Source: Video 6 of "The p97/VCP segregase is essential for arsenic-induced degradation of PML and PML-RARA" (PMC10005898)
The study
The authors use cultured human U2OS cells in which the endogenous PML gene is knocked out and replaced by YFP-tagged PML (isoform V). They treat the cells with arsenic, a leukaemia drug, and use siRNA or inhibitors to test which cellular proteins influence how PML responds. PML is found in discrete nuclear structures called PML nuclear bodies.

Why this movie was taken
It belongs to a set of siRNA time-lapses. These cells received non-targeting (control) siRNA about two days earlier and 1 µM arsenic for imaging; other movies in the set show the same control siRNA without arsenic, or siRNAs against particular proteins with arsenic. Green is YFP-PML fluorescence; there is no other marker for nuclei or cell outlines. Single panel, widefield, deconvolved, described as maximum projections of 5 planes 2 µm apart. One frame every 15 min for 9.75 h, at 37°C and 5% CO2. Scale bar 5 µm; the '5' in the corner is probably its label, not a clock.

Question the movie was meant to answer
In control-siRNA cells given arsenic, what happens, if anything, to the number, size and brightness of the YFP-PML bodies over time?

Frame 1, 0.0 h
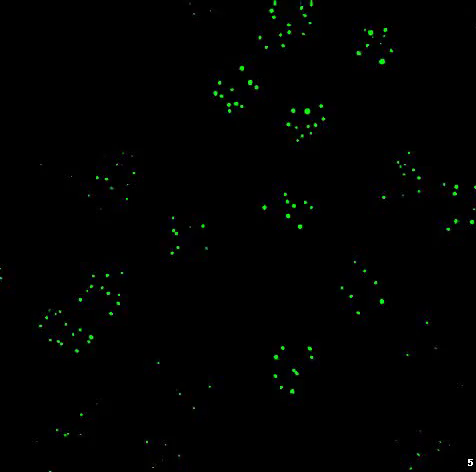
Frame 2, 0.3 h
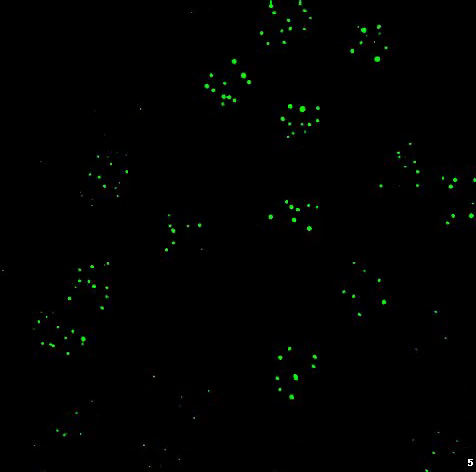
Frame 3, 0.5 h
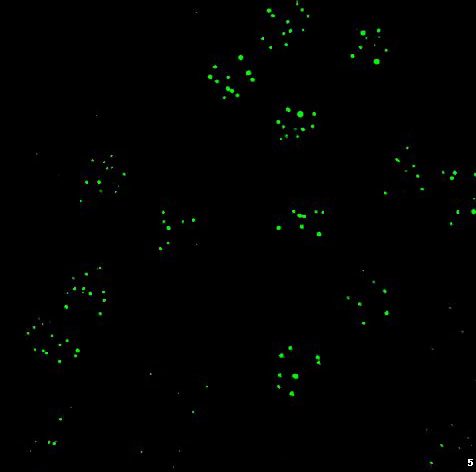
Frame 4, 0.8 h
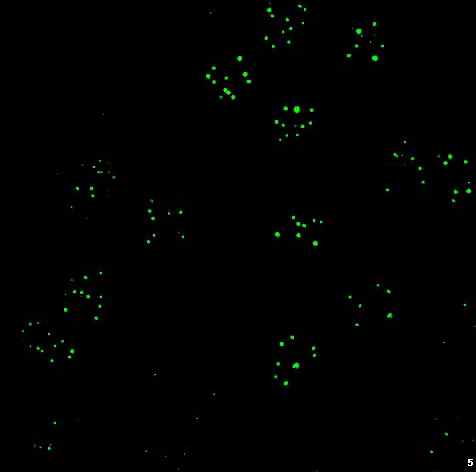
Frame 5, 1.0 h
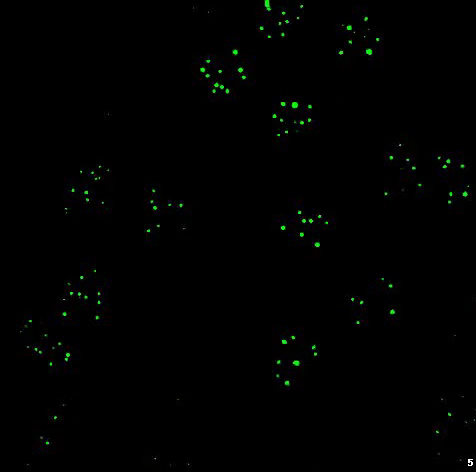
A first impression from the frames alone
Two similar, neighbouring PML bodies take opposite fates: one becomes dominant while the other shrinks to a trace. Seen: at the start, two bodies in this nucleus are about equally large, with a small satellite beside one. The trio stays recognisable through the nuclear turns. From about 3.6 h the body with the satellite looks larger than its partner, and it is clearly dominant by 4.4 to 4.9 h. It is the strongest body in the nucleus at 9.8 h, while its former equal is a small body by 7.4 h and nearly gone at the end. The notes say dominant bodies persist, but this one appears to emerge during arsenic. Inference: both bodies share one nucleoplasm, so cell-wide ligase level or PML content cannot alone explain the divergence. PML released from shrinking bodies may be recaptured by a favoured one (ripening-like), or the bodies may differ in SUMO, partners or ligase recruitment. An unseen early fusion or a change in focus could also contribute.

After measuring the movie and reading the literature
Equal neighbouring PML bodies: one vanishes, one persists
In one arsenic-treated cell, two protein bodies that start about equally bright in the same nucleus end very differently, one fading to almost nothing over ten hours while the other is kept and seems to grow slightly, but nothing shows that one feeds the other or that arsenic is needed for the difference.

First, the limits. Arsenic specificity is not shown: automatic tracks give divergent matched pairs in 4 of 28 with arsenic, 0 of 25 in the matched control, but 5 of 33 in the other untreated movie, and overlays of control nuclei reveal tracking errors. Transfer of PML between bodies cannot be tested in a single-channel, clipped projection.

What is seen is one well-tracked pair. In the left upper nucleus a nearly collinear trio, satellite - W - P, keeps its order through every turn. W and P start matched (4576 and 4966 units), part at about 3.6-4.1 h, and end at 7131 and 433, with P undetected in the last frame. P's decline lasts about 25 frames, so focus cannot account for it.

W's gain is softer. It is saturated and can jump by half in one frame, as expected when bodies move relative to planes 2 um apart. Comparing peaks rather than medians still gives about 1.2-fold, medians 1.33-fold and a clipped fit 1.5-fold. Most of W's growing dominance comes from its neighbours' disappearance: the nucleus loses about two thirds of its detected signal.

Two more nuclei of this movie were checked by eye. In the neighbour, 2 of 4 size-matched pairs diverge similarly; one small body rises 1.6-fold while a near-equal disappears. In the third nucleus, 0 of 6 pairs pass the same limit, two only just missing it. So unequal fates occur in 2 of 3 checked nuclei, not everywhere.

The first reader proposed recapture by a favoured body. W+P staying roughly constant fits that, but the scale is clipped. Frame-to-frame changes in W and P are no more opposed than W and a body in another nucleus, and a growing small body does not fit simple bigger-wins ripening. No merger with W is seen at the split, although bodies in the third nucleus do appear to merge. Body-specific net loss is the simplest account; ordinary new deposition could add W's small gain, since untreated bodies also grow (Fig. 3B). The inference that a nucleus-wide level alone cannot explain divergence is reasonable but untested.

The paper plots falling number and intensity with mean size flat (Fig. 3) or falling (Fig. S4), without tracking bodies; a later paper on these cells also averages. A falling count at steady mean size already implies staggered loss. What is left as new is the matched-sibling description. Unsaturated z-stacks and photoconversion of P would decide.

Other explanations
1. Ripening-like recapture by W of PML released from other bodies (about 17%). For: W rises while neighbours fall; in N2 the largest body rises 8242 to 9982 (then falls to 8306) and the small body 8 rises 1.6x. Against: body 8 was not a large body, so simple bigger-wins ripening does not fit it; size-rank correlations in the main movie are mixed (0.37, 0.75, 0.57, -0.21, 0.11); W-P detrended correlation is -0.23, no stronger than W with a body in another nucleus (-0.31); PML-V exchanges slowly (about 40% recovery in 20 min; PMC2854101), though not too slowly for hours.
2. Ordinary new deposition on some bodies, independent of losers (about 8%). For: total body area and intensity rise in untreated cells in Fig. 3B, and bodies grow in V1 and V5. Against: control-siRNA totals fall slightly in Fig. 5C; does not explain P.
3. Change of z position relative to planes 2 um apart (about 6% as main cause of W's gain; surely contributes flicker). Against: cannot explain P's loss.
4. Unseen fusion (about 4%). For: fusion-like contact does occur in this movie, N3 bodies 4 and 6. Against: nothing merges with W at the split; W-P distance never below about 13 px.
5. Identity swap or display rescaling (<1%): collinear order kept; other bodies fall in the same frames.

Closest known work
Nearest: PMC10005898 (source, opened): same cells and drug; averaged number, size and intensity. New here: fates of matched bodies inside one nucleus.
PMC12002637 (opened, passages): 15-h arsenic movies of the same cell system; number and intensity fall, mean size not significantly changed; averages.
PMC3889398 (opened, passages): YFP-PML isoforms with arsenic, early rise in body number, then degradation; no paired fates found.
PMC9122205 (opened, passages): arsenic-induced agglomeration of GFP-PML bodies by 24 h in CHO cells; a different outcome.
PMC2854101 (opened, passages): slow PML-V exchange; no arsenic in the passages read.
PMC13643503 (abstract opening only): coarsening and reverse ripening in BRD4 condensates; another system.

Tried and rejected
- Automatic tracking of N1 fails after about frame 29; its late values were replaced by hand-anchored positions.
- N2 and N3 tracks were checked by eye: N2 holds; in N3 bodies 4 and 6 touch and then merge in projection, so body 4 is contaminated.
- Cross-movie pair counts: overlays in V5 show tracking errors, and untreated V1 has as many divergent pairs, so no arsenic-specific claim is made.
- Fusion of W at the split: none seen.
- W-P anticorrelation as evidence for transfer: rejected, no stronger than with another nucleus.
- My first reading that W's pre-split peaks nearly reached its late level counted frame 15, the split frame, as early; corrected to a 1.2x envelope gain.
- Edge streaks and the intensity dip in V2: treated as imaging artefacts.

